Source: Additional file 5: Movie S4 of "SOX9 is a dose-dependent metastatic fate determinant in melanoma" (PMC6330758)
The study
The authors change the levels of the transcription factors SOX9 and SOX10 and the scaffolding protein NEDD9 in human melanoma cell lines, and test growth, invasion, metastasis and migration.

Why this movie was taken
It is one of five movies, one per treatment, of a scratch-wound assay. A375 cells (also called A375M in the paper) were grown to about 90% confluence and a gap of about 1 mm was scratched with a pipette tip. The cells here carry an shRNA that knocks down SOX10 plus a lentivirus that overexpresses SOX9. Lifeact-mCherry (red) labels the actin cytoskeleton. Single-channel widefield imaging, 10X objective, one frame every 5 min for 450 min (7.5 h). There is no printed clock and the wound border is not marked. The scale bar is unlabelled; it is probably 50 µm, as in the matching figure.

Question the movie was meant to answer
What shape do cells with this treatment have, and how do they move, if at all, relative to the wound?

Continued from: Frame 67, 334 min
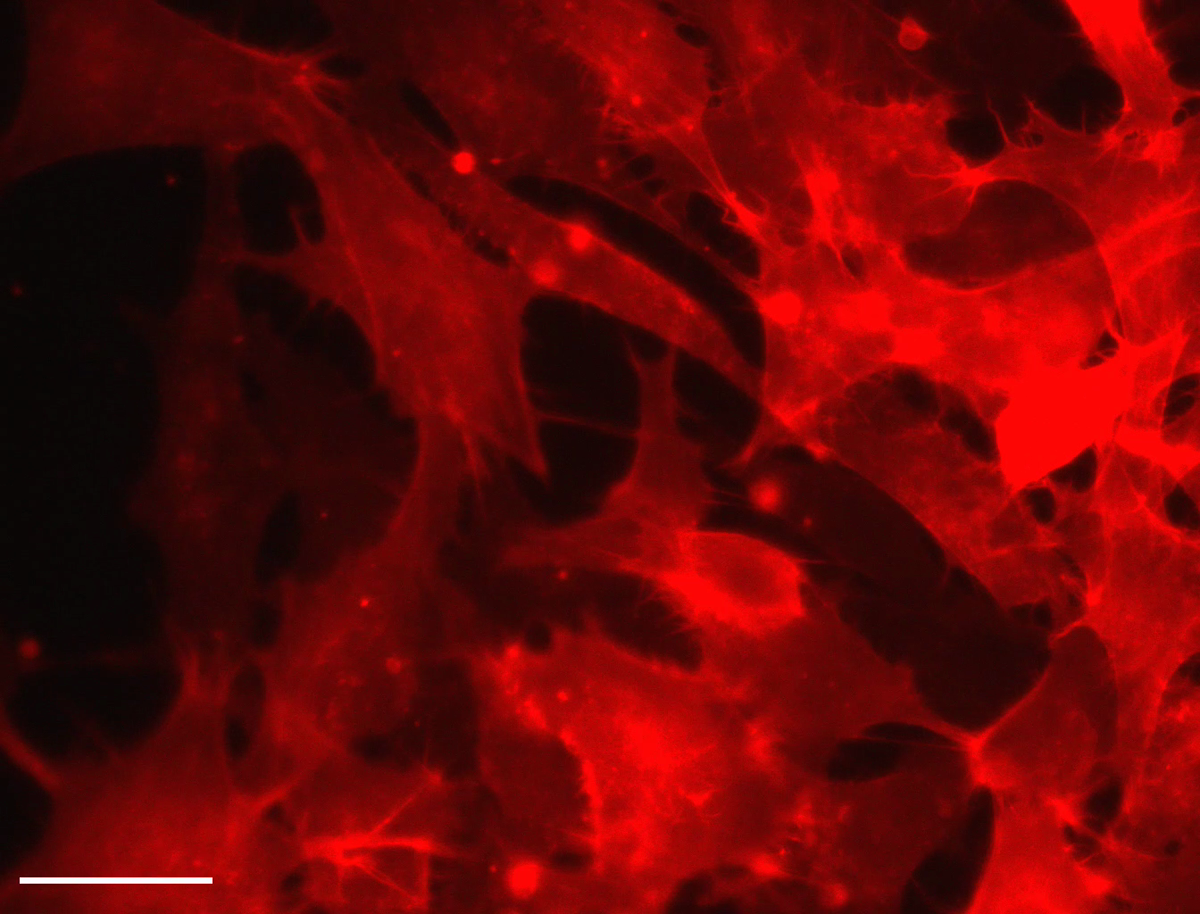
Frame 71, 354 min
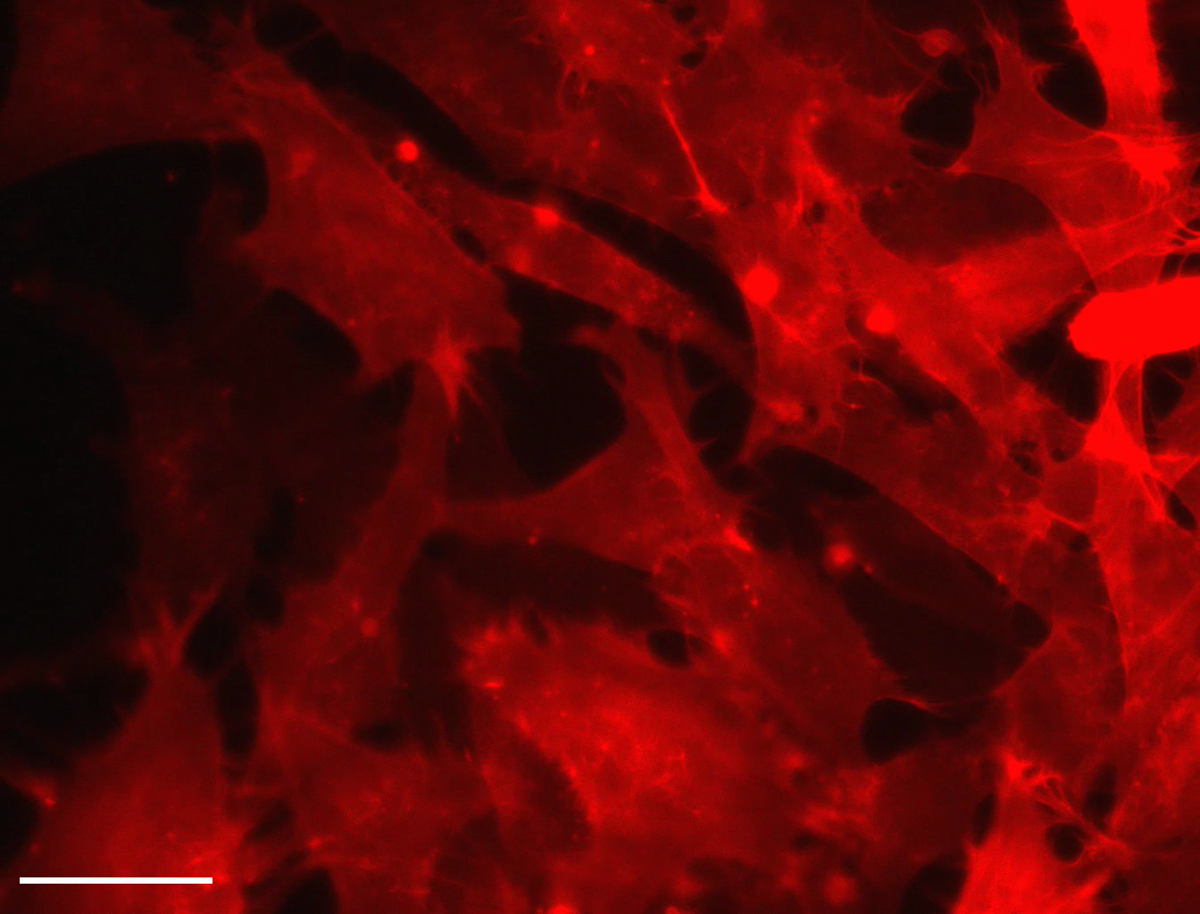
Two cells now turn resolved polarity into movement, in opposite directions. The migrating cell confirms protrusion before translocation: its rear points retract roughly 25–30 µm, mostly by 344 min, while its wound-facing side broadens from the spiky process and its body fills much of the adjoining pocket. A spiky F-actin focus remains at the rear, probably at its last strong adhesions.

The compact bright cell follows its winning arm, away from the wound. Its lower end withdraws about 33 µm, fastest after 349 min, baring substrate and exposing straight actin fibres that had run beneath or over it. These fibres continue upward into a dimmer fan-shaped cell, so they are probably that cell's lower attachment rather than tethers left behind. This late acceleration suggests successive adhesion loss, rather than the simple decelerating recoil of the previous interval. Its smooth ovoid outline could precede mitosis, but directed displacement fits better so far.

The blunt-tailed cell shortens its rear about 15 µm by 344 min, then thins and spreads wound-ward along a concave, tension-like edge. The elongated cell glides 10–15 µm as a slit opens along its flank. The dim border cell's front gains about 8 µm.

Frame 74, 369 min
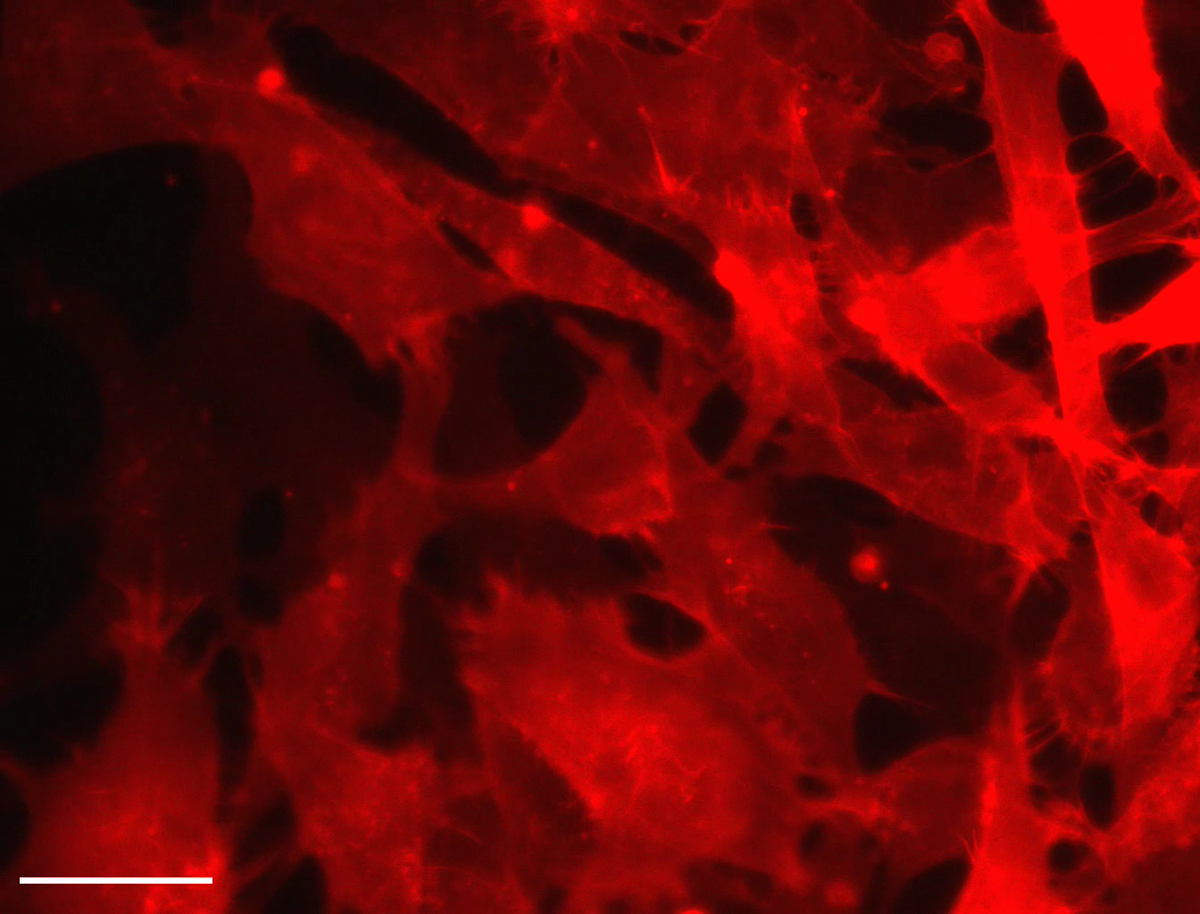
A strained cell far behind the margin collapses sideways between 359 and 364 min. It had held a broad, fibre-filled fan between neighbours; within five minutes it becomes a straight spindle, brightens and bares substrate on its side away from the wound. Fine actin strands crossing that gap are probably retraction fibres, so lateral adhesions likely failed under myosin tension while its end attachments held. Its lower end runs into the F-actin-rich focus below, where its straight fibres were already anchored. The compact cell's blunt end tapers and stays joined to the spindle's side, favouring continued withdrawal over mitotic rounding.

Nearer the wound, rear release is gentler: the blunt-tailed cell's rear advances about 20 µm over the interval, fastest from 359 to 364 min. The migrating cell's bright rear focus shrinks and shifts roughly 10 µm, consistent with its last strong adhesions weakening, while a dim sheet spreads into the pocket behind. The dim border cell's front gains only about 6 µm.

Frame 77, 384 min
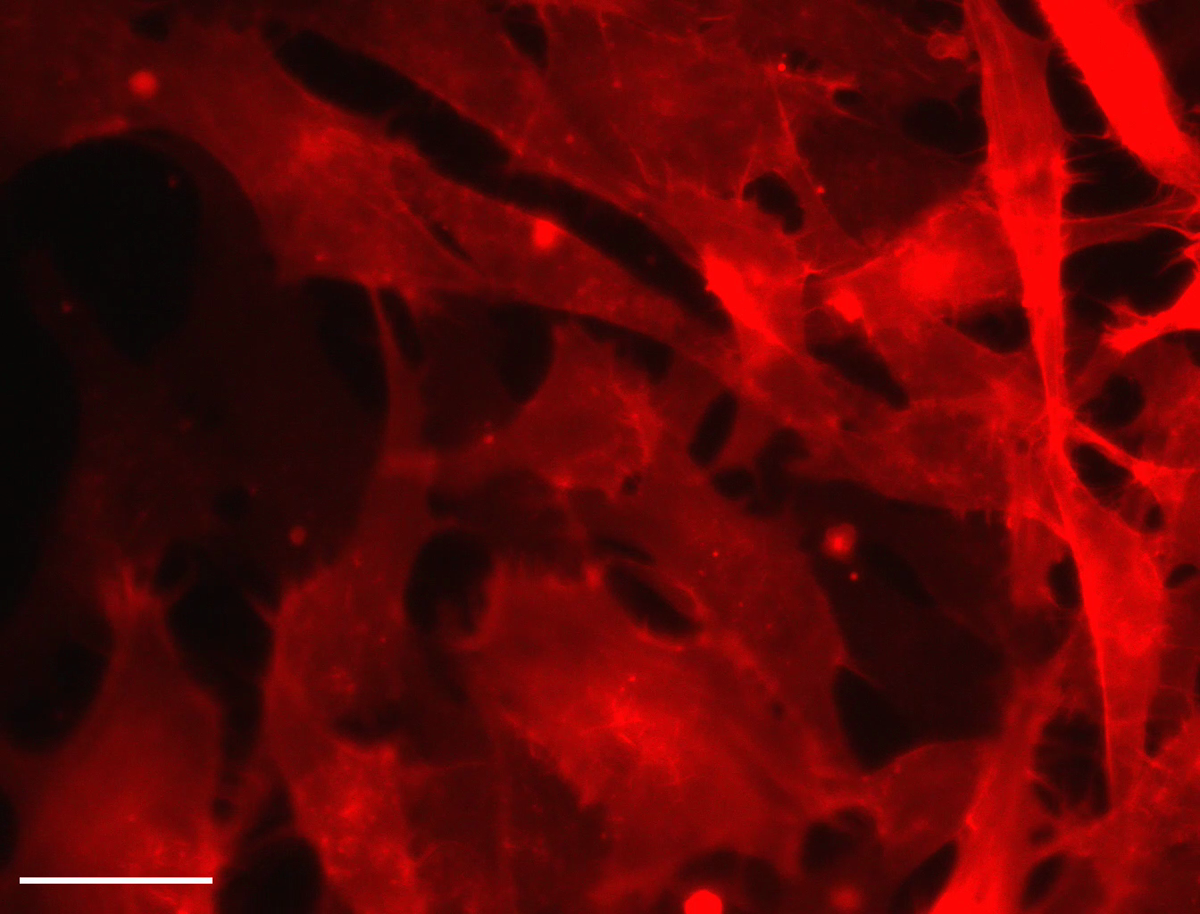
Cells around the collapsed spindle keep breaking side contacts while holding their ends, so tension is probably being focused into fewer attachments. The spindle stays collapsed and its lower end tapers further, reaching the shared F-actin focus as a narrow neck. The compact bright cell finishes letting go of it: its tapered end, joined to the spindle's side at 369 min, thins to a frayed tip and separates by 384 min, probably as adhesions fail under contraction. That tip moves back only slightly, so the cell's displacement away from the wound has slowed. Another bright cell, entering from the edge of the field beside the spindle, holds a blunt end roughly in place. The cell below draws into a spindle with a long tail, and gaps widen around the actin cord leaving the focus.

Nearer the wound, the migrating cell's rear focus disperses and its edge moves roughly 10 µm, consistent with its last strong adhesions releasing. The dim border cell's front gains about 6 µm, while a gap between two lower border cells enlarges, mostly by 379 min: individual advance still outpaces cohesion.

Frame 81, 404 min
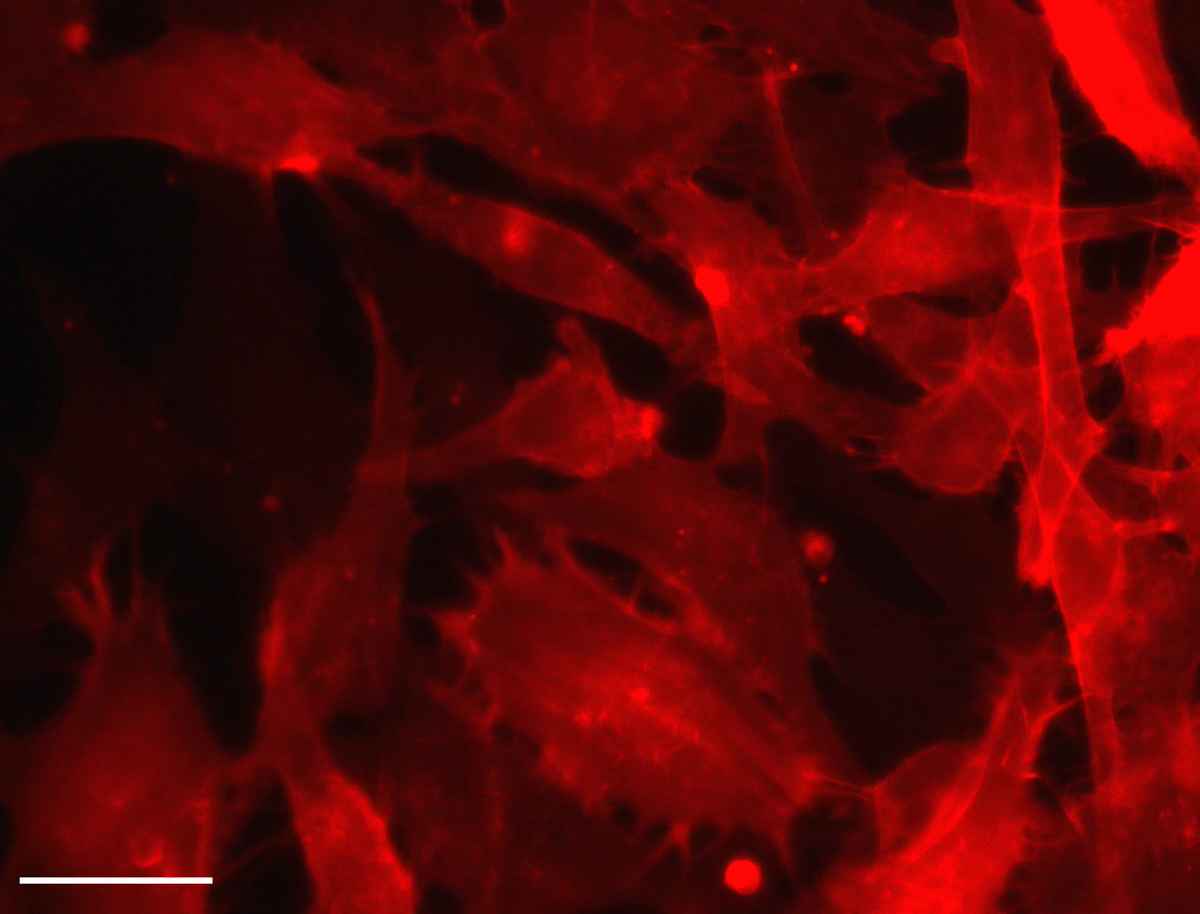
Rear release now separates cells moving in file toward the wound. The leading cell, probably the migrating one, stays joined to the elongated cell until about 399 min. Its rear then recoils roughly 20–30 µm within five minutes, gathering into an F-actin-rich knot that trails fine strands, as expected when adhesions give way under stored myosin tension. The elongated cell advances more gently, its puncta moving about 8 µm.

Behind the margin, the collapsed spindle partly re-spreads. Its narrow neck widens about threefold, mostly after 389 min, and the shared F-actin focus resolves into crossing strands, so my idea of tension focused into fewer attachments was only transient. The cell beside it instead draws its wound-facing edge back about 20 µm, becoming a smooth-rimmed oval with short retraction fibres. This is contraction; mitotic rounding is unproven.

The broad cell nearer the wound acquires a spiky fringe and clearer parallel fibres. It is probably contracting, although focus nearer the substrate also sharpens these.

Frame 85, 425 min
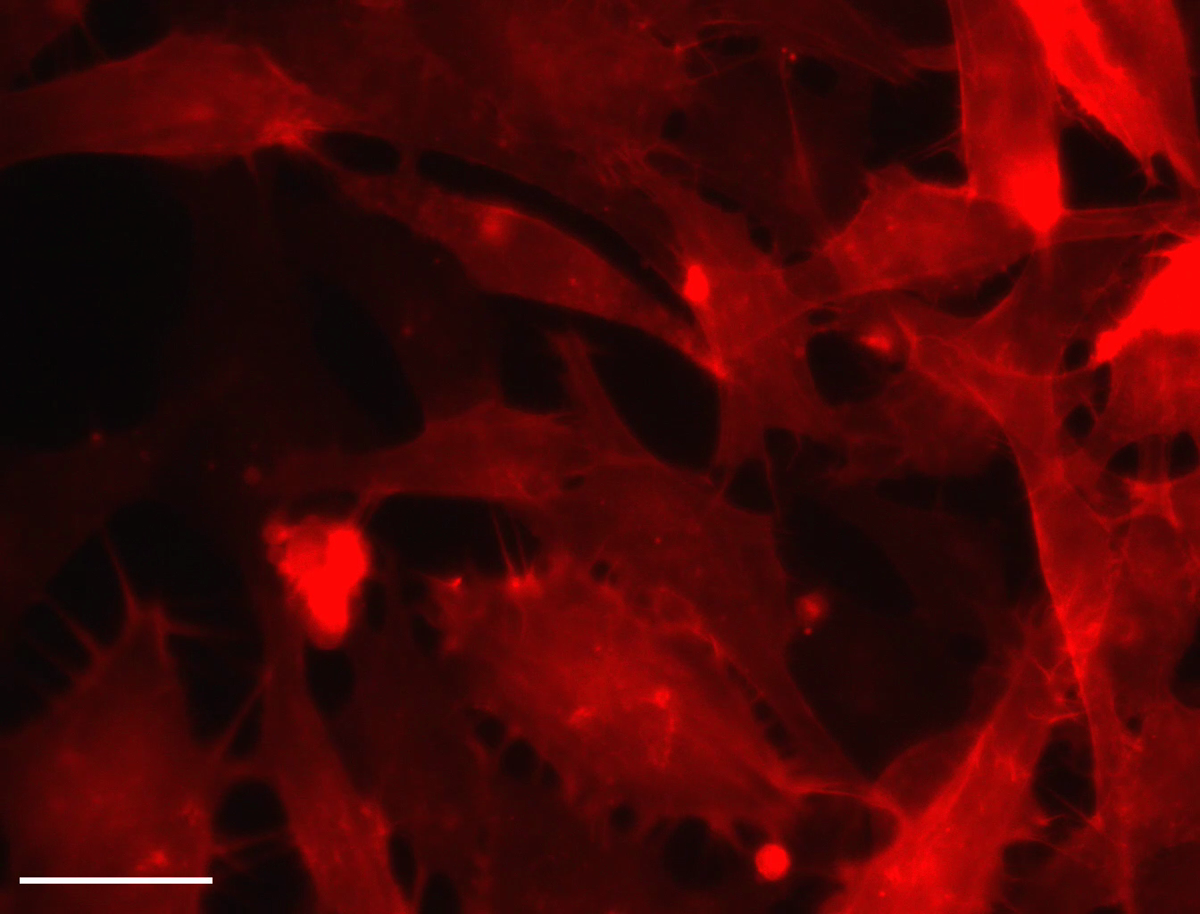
Stored tension is released abruptly in two cells, while a third turns rear release into orderly migration. Nearer the wound, a dim, long-tailed cell narrows by 415 min, then by 420 min collapses from about 80 µm long into a compact, intensely bright body, baring substrate. Its brightness probably reflects thickness rather than new actin. The lumpy, lobed outline suggests cortical contraction with blebbing; dying or detaching seems likelier than mitotic rounding, but no later frame yet decides.

Behind the margin, the long spindle loses its lower hold between 420 and 425 min. That end recoils roughly 70 µm and gathers into an F-actin-rich point, so its partial re-spreading was temporary. Its departure uncovers a forked, tension-edged cell that extends up from below; its crossing fibres were already visible over the smooth oval and beneath the spindle. The oval remains a separate cell: it dims and loses its smooth rim by 425 min, so it probably flattens again, without dividing.

The blunt-tailed cell's rear advances about 25 µm toward the wound, fastest before 410 min, as its body thins. The elongated cell's puncta glide about 7 µm, and the leading cell's rear knot disperses.

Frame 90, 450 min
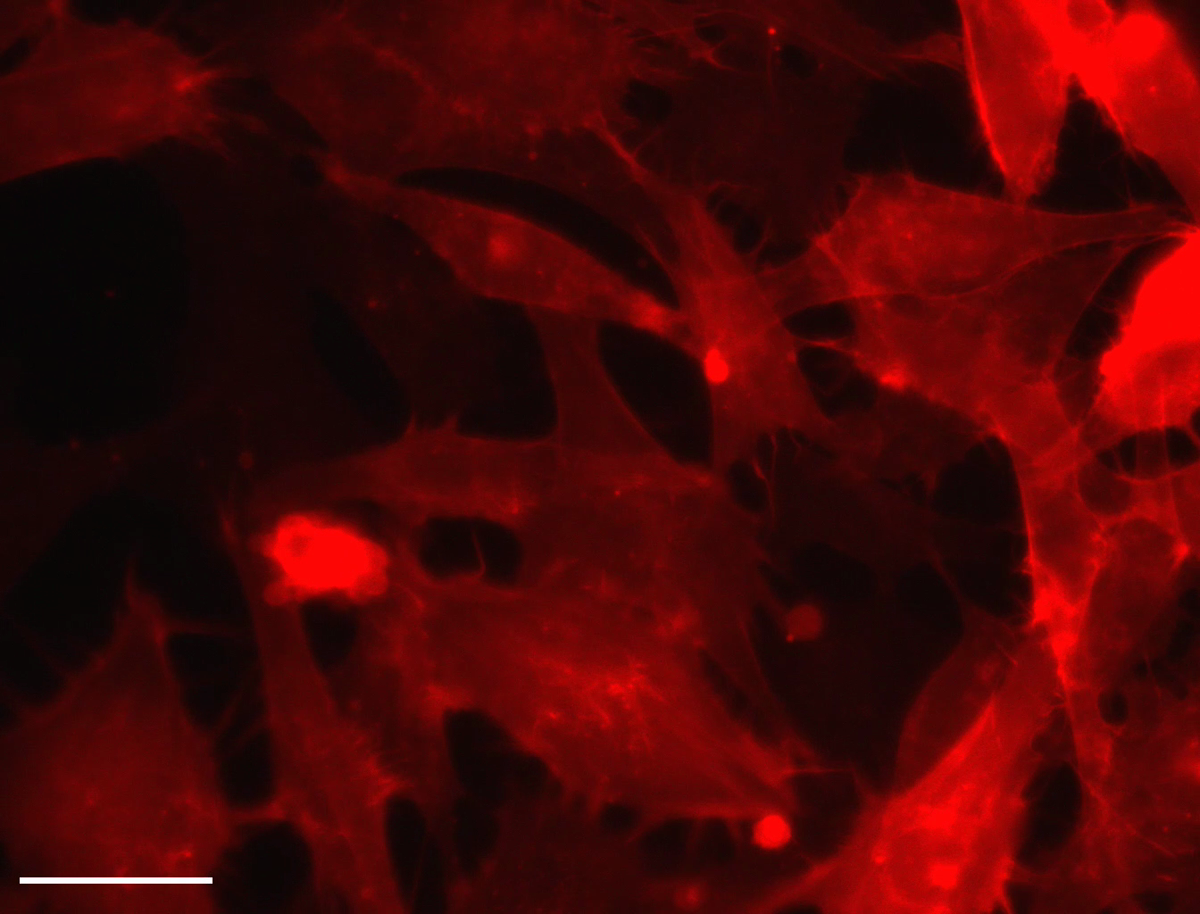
The sheet ends the movie still moving as individuals: one cell spreads, another translocates and a third fails to recover. The collapsed cell stays compact and hardly moves while its lobes keep reshaping. This favours sustained blebbing, perhaps in a dying cell, over mitotic rounding, but death is unproven.

Behind the margin, the forked cell fills its concave edges with a broad lamella. By 445 min it has closed most of the slit beside its neighbour, while a crescent opens on its side away from the wound. The long spindle's released end recoils about 10 µm more by 430 min, then stalls as its F-actin knot disperses and the end tapers, consistent with spent tension.

The leading cell's rear follows steadily, about 25 µm in 25 min, while the elongated cell's puncta stall. The broad spiky cell spreads over much of the pocket its fibres had crossed, so its suspected contraction did not last. Substantial bare substrate remains beside the border cells.

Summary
Cells at a wound edge polymerise actin to protrude, anchor through adhesions, and use myosin tension to pull the body forward and free the rear. Here these steps were often out of phase. The prominent border cell extended its arm tip roughly 90 µm by 238 min (if the bar is 50 µm), while its rear clearly followed only by 293 min. Cells behind the margin also moved wound-ward from about 137 min, usually by slow protrusion followed by rear recoil, for example about 40 µm between 303 and 313 min. One elongated cell instead glided, about 35 µm from 293 to 354 min, before slowing. Neighbours repeatedly separated, rejoined and overlapped, leaving fine actin strands across shifting gaps. Cells also divided: one showed a clear furrow at 162 min, another probably divided after about 195 min. From 354 min, lateral contacts failed in several cells behind the margin. One cell collapsed at 420 min and stayed lobed to the end. Bare substrate remained at 450 min.

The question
Most cells are large, flat and strongly spread, with tapered or spindle shapes, concave edges, stress fibres and spiky fringes (0, 238, 354 min); compact shapes are mostly transient. They move wound-ward largely as individuals in a loosely connected sheet, by uneven extension and rear release. Compare 0, 91 and 238 min for advance, and 354 and 450 min for cells following. Some stall, and one moved away (334–369 min). In the study's companion movies, scrambled-shRNA cells look similarly spread and spiky, whereas many SOX10-knockdown cells near the margin are round and clustered; by eye, this treatment resembles the scrambled control more. The movie answers shape and direction clearly, but the effect of treatment only partly: each treatment is one field, the opposite edge and protein levels are absent, leaving fields are lost, and migration cannot be attributed to SOX9 or SOX10.

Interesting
1. Rear adhesion release may limit speed: cells stretch, then recoil in steps (303–313, 399–404 and 420–425 min). I am fairly confident of the recoils, less of their cause. Image paxillin or vinculin with Lifeact, and perturb myosin, FAK or calpain.

2. Mitotic duration may vary: one cell rounded for about two hours before a furrow-like indentation (76–197 min), another furrowed within 30 min (131–162 min); two cells in the scrambled-shRNA movie took about 45 and 80 min. Confidence is low to moderate, since mitosis was inferred from shape in two cells per movie, and illumination can itself prolong mitosis (PMC10620154). Add H2B and tubulin reporters, and time many divisions against control cells.

3. A long-tailed cell collapsed within five minutes and kept reshaping its lobes (420–450 min). This could be death, phototoxic damage or a switch to bleb-based contractility; I am sure of the collapse, not its meaning. In other melanoma cells, SOX9 overexpression and SOX10 knockdown both promote apoptosis (PMC4309598), but one cell is not evidence of that here. Use a caspase reporter and a membrane-integrity dye, lower the light dose, and test ROCK inhibition.

